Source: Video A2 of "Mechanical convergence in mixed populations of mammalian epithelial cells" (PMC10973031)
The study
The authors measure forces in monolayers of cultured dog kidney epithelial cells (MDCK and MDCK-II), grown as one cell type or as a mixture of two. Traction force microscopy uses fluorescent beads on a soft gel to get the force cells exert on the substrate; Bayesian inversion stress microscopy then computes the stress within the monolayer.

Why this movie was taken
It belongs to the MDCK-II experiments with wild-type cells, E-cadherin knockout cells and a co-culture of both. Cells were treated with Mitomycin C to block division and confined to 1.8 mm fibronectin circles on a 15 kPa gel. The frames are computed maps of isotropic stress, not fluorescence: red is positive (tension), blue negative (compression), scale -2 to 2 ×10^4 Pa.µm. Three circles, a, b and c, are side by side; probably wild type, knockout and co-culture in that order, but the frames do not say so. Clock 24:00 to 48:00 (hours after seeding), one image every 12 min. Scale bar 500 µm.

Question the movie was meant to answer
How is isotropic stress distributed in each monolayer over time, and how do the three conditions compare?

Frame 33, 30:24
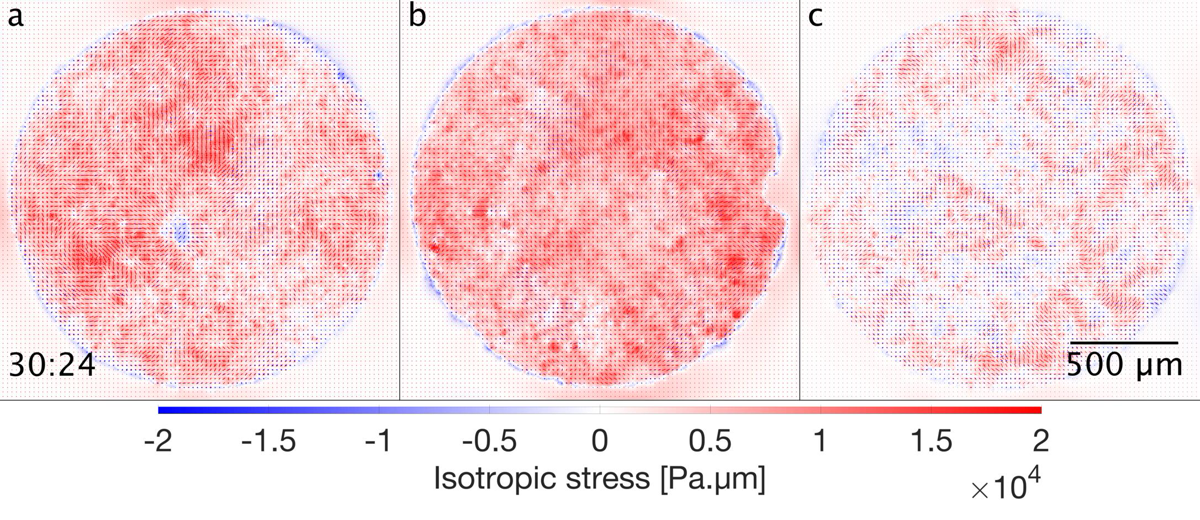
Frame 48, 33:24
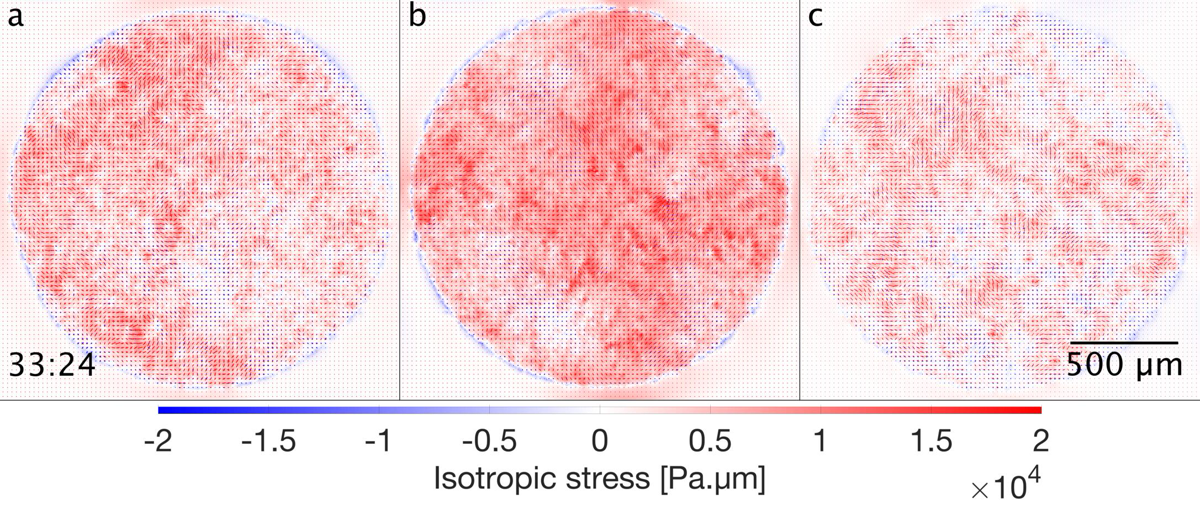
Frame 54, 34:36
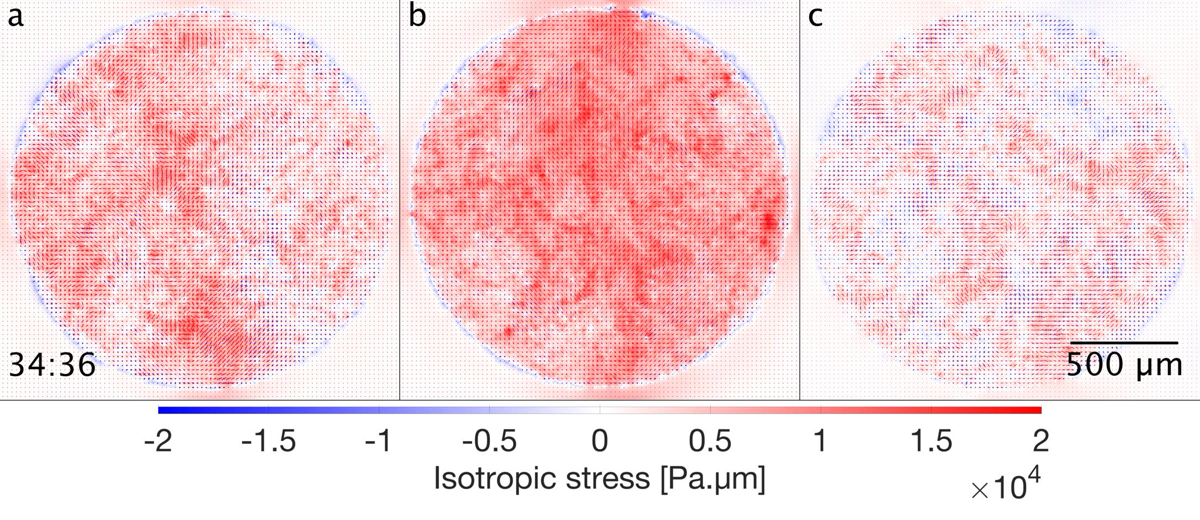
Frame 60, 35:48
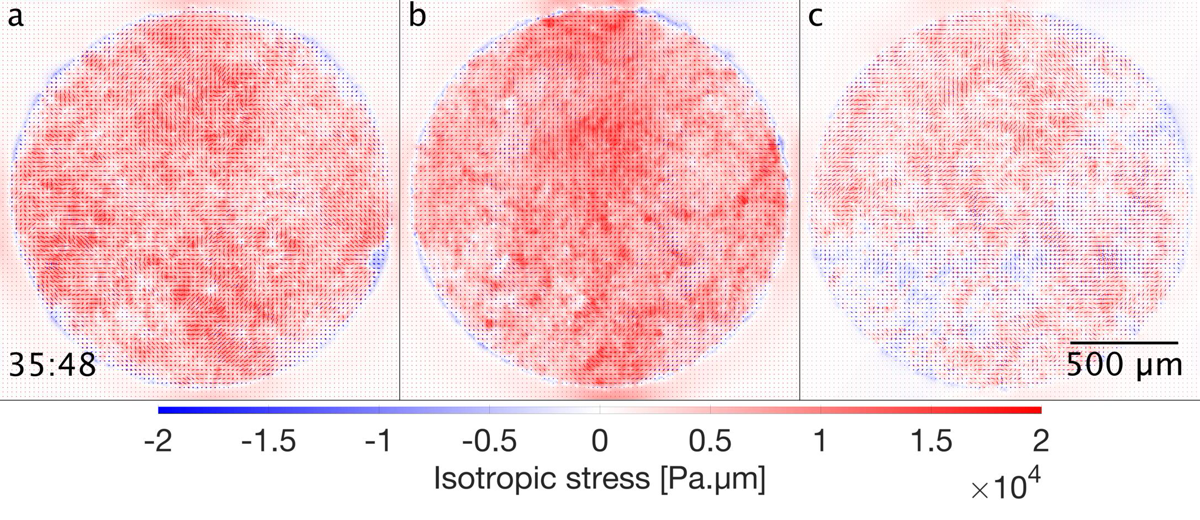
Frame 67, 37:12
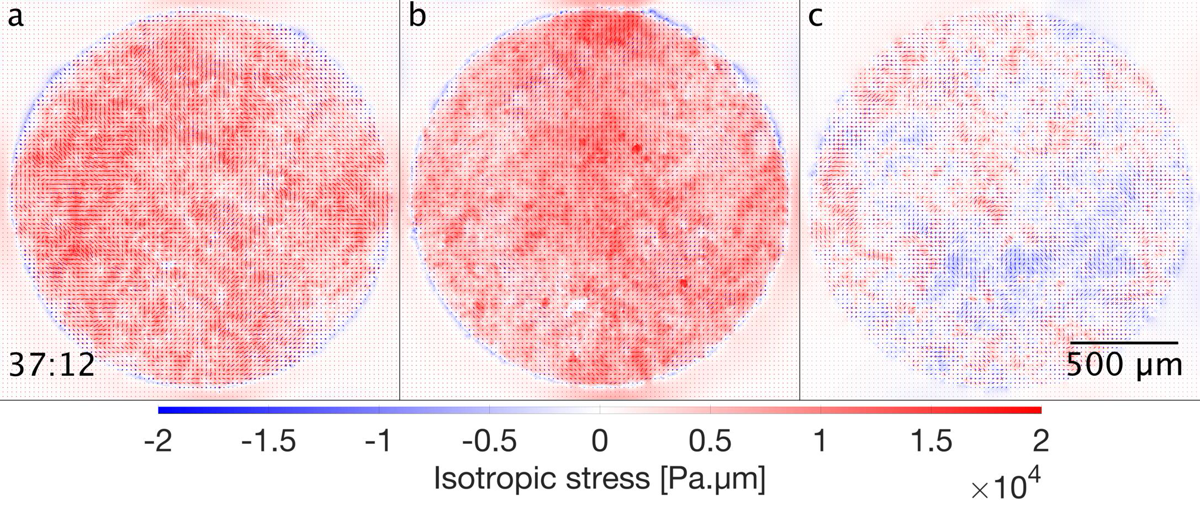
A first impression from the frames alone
Failures share a sequence: point-like strong compression first, then a wider disc or segment. Seen: several sites in a (30:12, 40:12, 40:24) begin as a compact, strongly compressive spot that widens as it weakens. Sheet b's margin shows a small dot at 40:12-40:24 that becomes a compressive segment by 40:48, and b's third disc starts from a small central spot at 47:24. The notes describe the sequence for a but do not link it across sheets or to the margin. Inference: the shared course suggests nucleation and outward growth of one kind of event, such as a small blister or local detachment peeling outward, with size and persistence set by the surrounding adhesion. An empty hole opening should not start with peak compression.

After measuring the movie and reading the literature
Sudden stress-loss patches; shared sequence in few
In stress maps of two kidney cell sheets, small patches abruptly switch from pulling to apparent pushing, but only 4-5 of 13 automatically detected events both start at their strongest and then widen, so no single course is shown and the cause is untested.

The shared sequence is not supported as a rule. Of 13 events found automatically, 10 are strongest when first detected, 8 then widen by at least a fifth, and only 4-5 do both; among interior events it is 1-2 of 7. The two that at least double in radius are not strongest at onset. These counts carry a bias: the detector favours abrupt starts, and a stricter cut re-dates the last disc. The tests that would settle the cause, bead displacements and cell images at the sites, cannot be run on this file.

The patches themselves are clear features of the maps. In the one wild-type circle, four interior sites turn from tension to apparent compression within one or two 12-minute frames, three of them to about -0.9 x10^4 Pa.µm. In the one knockout circle all three interior events occur at the same place, and rim segments appear too. Nothing comparable appears in the one mixed circle, but it carries less stress throughout, so its absence says nothing about cell type.

Courses differ. The knockout's first disc shrinks from the start, its second is about 100 µm in radius when first seen, and its third starts faint and peaks as a wide disc. A rim dot strengthens as it widens. Integrated compression decays, plateaus or grows. What is more consistent is the aftermath: stress stays below the sheet mean for 1-2 h in wild type and for hours at the knockout site.

A local loss of adhesion is the best inference, not a demonstration. MDCK sheets peel spontaneously from weakly adhesive silicone, and this gel is silicone. But a 200 Pa lumen, misread by two-dimensional traction microscopy, would give under a tenth of the early spots' compression and about a third of the largest disc's. A tear is not excluded, because free rims also read slightly negative. An imaging fault is not excluded either: one focal slice per frame, stitched tiles, a fixed site, and onsets bunched near 40 h (5 of 13, post-hoc p=0.03). Against a fault, footprints evolve over several frames and map noise does not rise.

The passages searched, Figs. 1, 4, 5, 6, A1 and the supplement text do not report the events; averages hide them. Domes and holes are known. What remains possibly new is compact, strong apparent compression at onset, in two circles, cause unknown.

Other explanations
1. Hole or tear (23%). FOR: abrupt loss of tension and lasting slackness; the free rims also read slightly negative (5th percentile about -0.1), so the first reader's rule that a hole should not start with peak compression is not safe. AGAINST: -0.9 to -1.0 far exceeds ordinary rim values, and holes are reported on soft rather than stiff gels.

2. Imaging artefact: debris, defocus, focus-slice choice, tile seams (22%). FOR: one focused slice per frame, 3x3 stitching; the beads cannot be checked; a recurrent fixed site could also be a bead or gel flaw; onsets cluster, 5 of 13 within frames 80-86 (post-hoc p=0.03; 0.02 for a alone; no clustering in b alone, p=0.84). My earlier p=0.0008 used a hand-picked list and is superseded. AGAINST: multi-frame evolution; no rise in map noise; a-b frame changes uncorrelated (r=0.08); only 1 of 5 sites (a2) lies near a guessed tile seam (true seams unknown).

3. A disturbance near 40 h triggering real events: could act with any cause. Whether a and b were recorded together is not stated in what I read.

4. Extrusion or contraction of a few cells, or another cause (20%). FOR: a1-a4 start at about 40-50 µm radius or less. AGAINST: discs of R=136-191 µm.

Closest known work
Nearest opened: PMC10329037 (passages). MDCK domes delaminate spontaneously from low-fibronectin motifs on 3 kPa PDMS; 3D traction shows uniform downward pressure with an upward ring, and volume fluctuates. Same: cell family, silicone gel, round footprints, fluctuation. Differs: patterned sites, 3D traction; no 2D apparent compression at onset in the passages read. Left as possibly new: strong apparent compression in a patch a few cells wide at onset, if it is biological.

PMC13469578 (passages): model of spontaneous hole formation, discussing MDCK holes on soft but not stiff gels. Same: abrupt local failure. Differs: a model; no compressive disc or recurrence at one site in the passages read.

PMC6934680 (abstract only): epithelial barrier pressure 100-300 Pa, including domes.

PMC9050750 and PMC10690596 (abstracts only): kidney cell pumping; dome-cell mechanics.

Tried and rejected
- Common 'peak first, then wider' course: 4-5 of 13 events, 1-2 of 7 interior.
- Fixed force spreading out: not general; integrals decay, plateau or grow.
- My own first reading that 'peak first' also fails in most of b: corrected. With automatic detection 10 of 13 peak at onset; it is the widening that often fails.
- Hand-picked clustering p=0.0008: replaced by p=0.03 on the automatic list.
- Mistracking in a single frame: unlikely. Frame-wide jitter: r=0.08. Tile seams: 1 of 5 sites near a guessed seam.
- Onset at tension peaks: no rule; prior percentiles 53, 99, 45, 45, 72, 79, 3.
- Lumen pressure for the early spots: more than tenfold too small.
- A check had truncated output and a misplaced a2 centre; a check replaces it.

